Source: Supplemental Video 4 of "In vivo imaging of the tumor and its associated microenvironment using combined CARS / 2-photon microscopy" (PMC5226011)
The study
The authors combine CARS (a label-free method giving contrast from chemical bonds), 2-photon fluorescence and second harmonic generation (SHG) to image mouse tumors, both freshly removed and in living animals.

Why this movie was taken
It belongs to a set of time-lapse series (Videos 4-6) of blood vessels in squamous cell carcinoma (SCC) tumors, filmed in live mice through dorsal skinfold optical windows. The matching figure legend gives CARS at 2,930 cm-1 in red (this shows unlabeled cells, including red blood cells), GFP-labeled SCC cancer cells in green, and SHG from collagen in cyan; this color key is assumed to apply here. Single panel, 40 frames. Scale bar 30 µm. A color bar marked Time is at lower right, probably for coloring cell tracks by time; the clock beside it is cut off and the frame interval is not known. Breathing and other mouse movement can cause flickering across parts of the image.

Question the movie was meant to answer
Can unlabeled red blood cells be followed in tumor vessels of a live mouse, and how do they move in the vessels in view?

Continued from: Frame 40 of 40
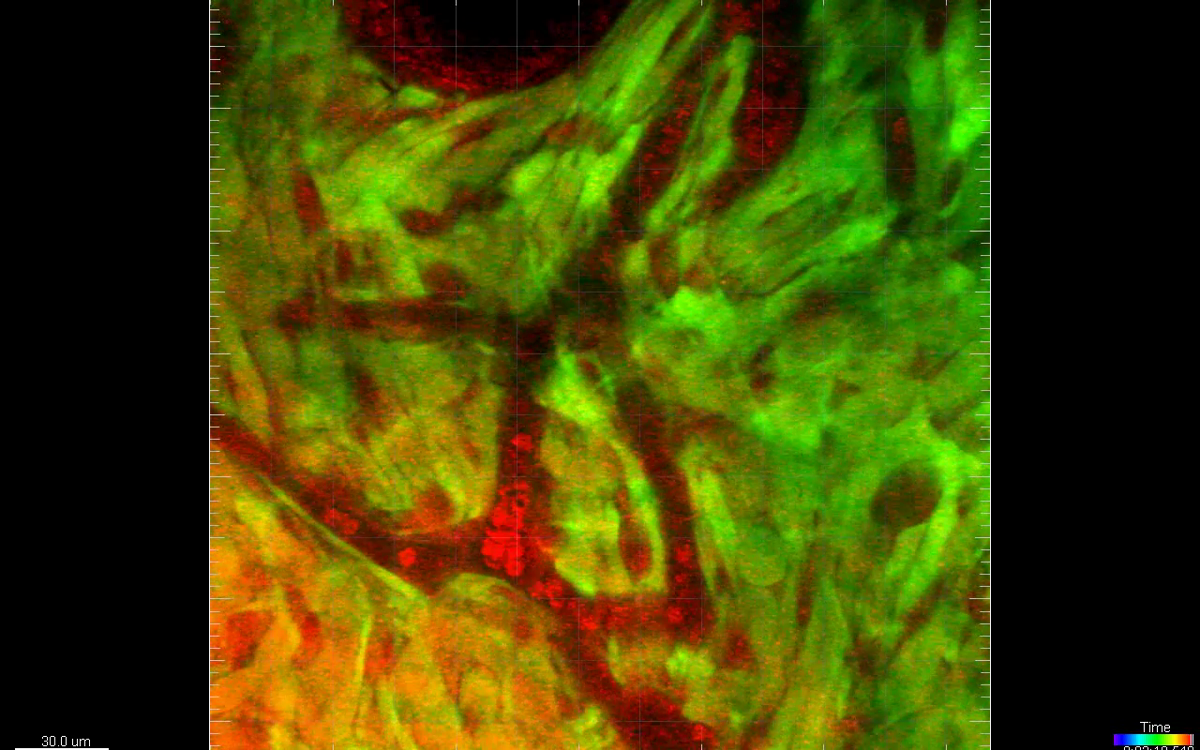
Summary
In this living squamous cell carcinoma, microvessels threading between GFP-expressing cancer cells carry blood very slowly and unevenly over about 2 min 10 s by the clipped clock. One path moves throughout: red cells come down the upper branch at about 2-3 µm/s, pass through the central vessel, round the junction, and leave through the exit and the short link to the right-hand bend at about 1.4-2.6 µm/s. Their speed falls and rises together along the central path, slowest at about 17-47 s and fastest at about 1:20-1:37, which suggests a shared driving pressure. Cells arrive in groups separated by cell-poor plasma. The junction crowd keeps exchanging members and slows little at the turn, so it is not a clot.

In the right-hand vessel, sparse cells drift toward the same bend at about 1 µm/s at first and 0.4-0.7 µm/s later. The two streams meet there and disappear, probably into an outlet below or above the focal plane. The left branch is essentially stagnant: its lone cell and small group creep about 3-4 µm away from the junction during the first minute and then stop. A lone cell in the lower vessel also stays within about 2 µm. Even the moving vessels are hundreds of times slower than mouse brain capillaries, at 0.4-1.4 mm/s [PMC7758475].

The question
Yes, for these slow vessels. Unlabeled red cells are clearly detectable by CARS. Single cells can be followed in the left branch throughout (frames 1-40), in the right-hand vessel (frames 1-10, and another from about frame 19 to the end), and for several scans in the junction exit (frames 5-9 and 11-15). In the crowded central vessel, the cell pattern still matches between scans about 3.35 s apart, and the shift doubles over two scans, so flow toward the junction and on to the bend is established. The upper branch, though grainy, also gives a direction and speed. The outlet at the bend is not seen, and vessels with much faster flow could not be measured at this scan rate.

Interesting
The moving stream repeatedly passes the mouth of the stalled branch. This could mean the branch is blocked, or lies between points of equal pressure; the early creep of its cells away from the junction shows it was not fully rigid. I am confident of the stasis, unsure of its cause. An injected plasma dye with a depth stack would show whether plasma still moves and whether a plug exists.

The central vessel carries many cells and the right-hand vessel few, although both appear to start near the same branch point. Where vessels split, the branch with the faster flow is known to receive a disproportionate share of red cells [PMC4735796], which could explain this. The bursts could come from the same splitting, a transient upstream blockage or fluctuating pressure; focus changes could exaggerate the gaps. High-speed imaging of the branch point, with breathing and heartbeat recorded, could separate these causes.

Tumor tissue across the whole field loses GFP signal while CARS stays steady: about 29% on average, nearer 40% at lower left and 25% on the opposite side. Steady CARS makes focus drift less likely than GFP bleaching, and nothing shows a real change in the cells. A lower-power control and re-imaging after a dark rest would test this.

